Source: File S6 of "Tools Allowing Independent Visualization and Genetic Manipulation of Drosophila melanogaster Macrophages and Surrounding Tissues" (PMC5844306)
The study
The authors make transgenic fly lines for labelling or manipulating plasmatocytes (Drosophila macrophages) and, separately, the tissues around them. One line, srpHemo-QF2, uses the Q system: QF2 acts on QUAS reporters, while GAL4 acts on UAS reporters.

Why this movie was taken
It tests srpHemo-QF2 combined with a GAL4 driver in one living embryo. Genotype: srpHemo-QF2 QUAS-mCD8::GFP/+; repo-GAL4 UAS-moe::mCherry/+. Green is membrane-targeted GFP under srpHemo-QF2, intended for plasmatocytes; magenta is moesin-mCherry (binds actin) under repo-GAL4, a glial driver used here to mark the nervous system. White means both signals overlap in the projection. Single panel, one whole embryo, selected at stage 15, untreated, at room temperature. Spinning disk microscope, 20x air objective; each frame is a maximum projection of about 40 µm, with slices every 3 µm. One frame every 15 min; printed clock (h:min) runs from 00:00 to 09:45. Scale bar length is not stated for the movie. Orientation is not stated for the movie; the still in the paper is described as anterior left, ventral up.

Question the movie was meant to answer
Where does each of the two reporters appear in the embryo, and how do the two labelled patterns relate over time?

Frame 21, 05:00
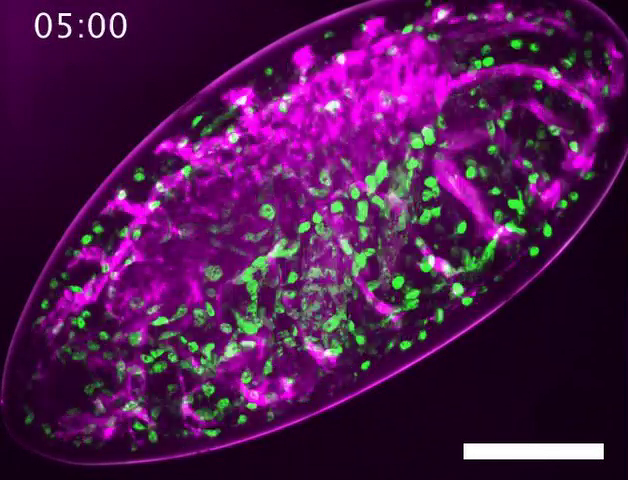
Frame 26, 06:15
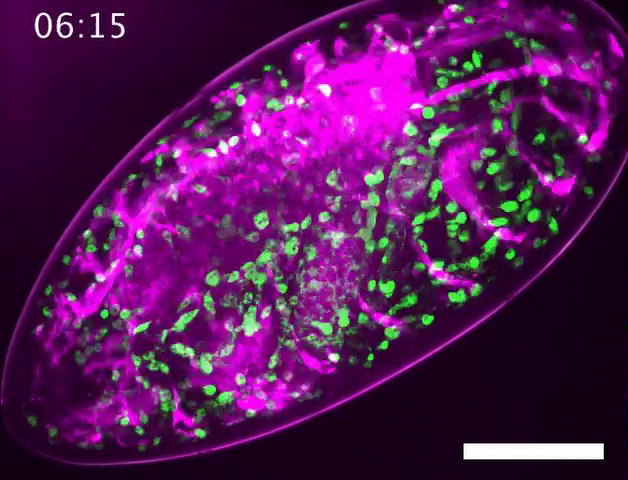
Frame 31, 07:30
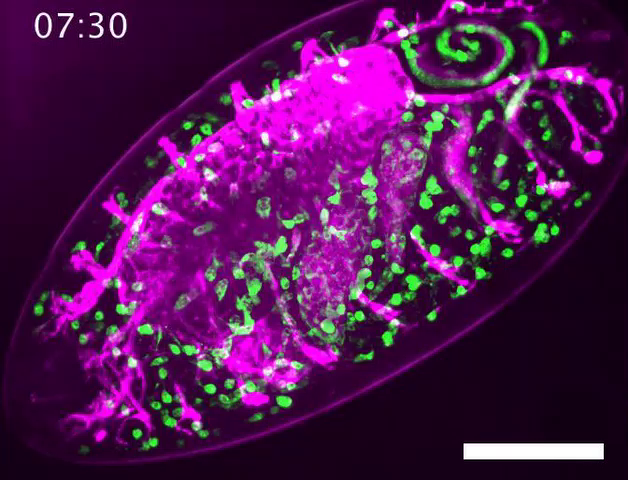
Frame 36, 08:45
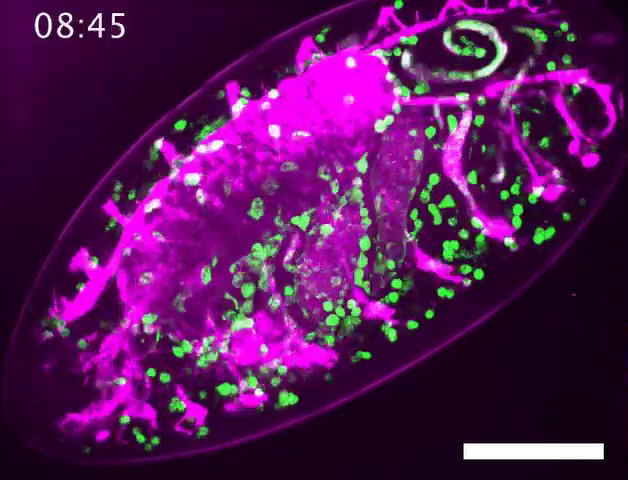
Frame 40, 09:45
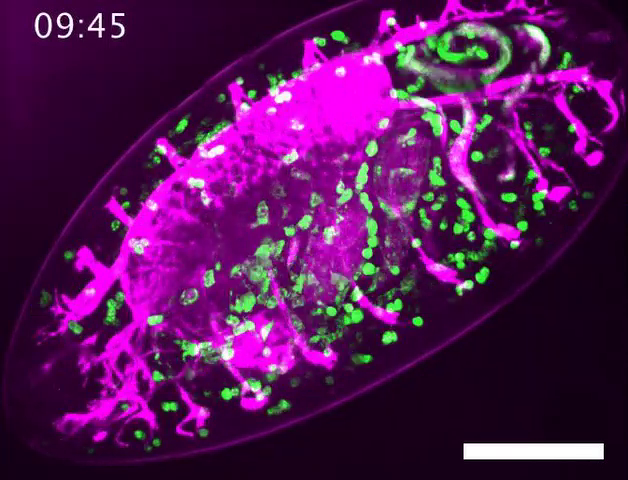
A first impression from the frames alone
A coiled organ outside the plasmatocyte population carries GFP-channel signal and changes its channel balance within 15 min. Seen: from 06:30 partial loops resolve into a smooth spiral tube that is mostly GFP-channel at 07:30-08:30, whitish at 08:45, then has a mixed outer turn and a mostly GFP inner turn at 09:00-09:45. Neighbouring plasmatocytes do not change colour with it. Inference: these are probably Malpighian tubules. The swing is too fast for a change in gene expression, so moving autofluorescent contents or a change in depth may overlie steady signal in the tube wall. If part of the signal is real reporter, the srpHemo-QF2/QUAS combination is not restricted to plasmatocytes late in embryogenesis, which matters to users of the line.

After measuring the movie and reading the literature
Glowing embryonic tubule: colour swing partly image misalignment
Late in development a coiled tube, probably a kidney tubule, glows in both colour channels of this one fly embryo, and in at least three frames its greener look arises partly because the red and green pictures of it do not line up.

What was not testable comes first: no movie shows a reporter-free or QUAS-only embryo at this age, and only projections are available. The source of the tube's signal is therefore inferred, from one embryo.

From about 06:30 a smooth tube winds into a spiral behind the nerve cord, and a second stretch crosses the long posterior nerve. It is continuous; round plasmatocytes are separate from it. Its green grows while plasmatocyte brightness stays flat. The first reader was right that a non-plasmatocyte organ appears in the GFP channel.

The displayed colour swing is also there: red/green is 0.48-0.53 at frames 31, 34 and 35 and 0.79 at 36, with plasmatocyte medians at 0.20-0.28. The red channel offers a partial explanation. In 3 of 11 measured frames (31, 34, 35) a red copy of the outer turn lies 7.5-9 pixels inside the green one; in frame 36 the two nearly coincide. Shifting red restores the local correlation, most clearly in frame 31 (0.29 to 0.84). The midgut shifts by 0-1 pixel in 10 of 11 frames, on weak correlations. Motion between sequential exposures fits, but channel order is not stated in the Methods passages.

Misalignment is not the whole story. Frame 33 looks green with only 2 pixels of offset; frame 32 is unusable; red peak height ranges 68-176; the second tube's red goes from 18 at frame 31 to about 197 at frames 39-40; the inner turn stays mostly green; the bottom turn is offset only 2-3 pixels; and green from other frames also matches the red arc well. Depth or content changes probably contribute, and I give misalignment only about 50% as main cause across the whole interval.

The organ is probably a posterior Malpighian tubule: these tubules loop, posterior tips contact nerves beside the hindgut, and urate enters the lumen at the end of embryogenesis. Aedes tubules autofluoresce under short- and long-wavelength excitation, so autofluorescence is the favoured source. True QF2 expression remains possible.

Figure 4B of the paper prints the coil with green, white and magenta turns and names only plasmatocytes and nervous system; passages read do not discuss it. The result is modest: signal from this organ should not be counted as plasmatocytes, and overlap colour here should not be read as changing expression. A sibling without QF2, imaged in single slices at the same settings, would decide.

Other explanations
1) Depth, focus or content changes alter brightness. For: red peak 68-176, low in frame 33 with little offset; second tube red 18 to about 197. Against: they do not by themselves give the laterally displaced copy in 31, 34, 35. Main cause over the whole interval about 40%; moving contents and depth cannot be separated in projections.
2) Real srpHemo-QF2/QUAS-mCD8::GFP expression in the tube. For: bright green; paper admits extraneous larval fat-body expression. Against: red signal too, which QF2 does not drive. No control. About 20%, possibly added to autofluorescence.
3) Fixed camera or chromatic misalignment. Against: midgut 0-1 px in 10 of 11 frames, though weakly correlated, and coil offset varies between frames. About 5%.
4) Plasmatocytes coating the tube. Against: continuous smooth profile and red signal; round cells are separate. About 5%; no single slices.
5) The coil is a gut loop or other tube. Width and position favour a tubule, but no marker. About 30%.

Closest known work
Nearest opened: PMC10778832 (passages): Aedes Malpighian tubule autofluorescence with 405 nm excitation and with 561 nm excitation/565-700 nm emission, and it cites Drosophila larval work. Same likely organ and two-band signal; differs in species, age and dissection, and has no 488 nm embryo measurement in the passages seen.
PMC5844306 (opened): same genotype, coil visible in Fig. 4B, not discussed in passages read.
PMC3898071 (opened, passages): Drosophila embryonic tubules loop, posterior tips contact nerves beside the hindgut, urate enters the lumen at the end of embryogenesis; no test of channel signal.
PMC10990484 (opened, passages): leakiness in a LexA/QF2 toolkit; not this line or organ.
PMC2941037 (not opened, search result): haemocytes ensheath embryonic tubules.
Left as new: only that in this movie a displaced red copy of the coil is measurable in 3 of 11 frames, a caution about overlap colour.

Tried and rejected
Whole-coil cross-correlation gave weak shifts, at most 3 px, because plasmatocytes, compression outlines and a 6 px limit interfered; this went against the reading until the outer turn was isolated. The other-frame null did not make the 2D match unique. Fast gene-expression switching is rejected on speed. Whole-image misregistration is disfavoured by the weak midgut control. Global display brightening is disfavoured by flat plasmatocyte values, though green there is near saturation. The five other movies cannot serve as controls.

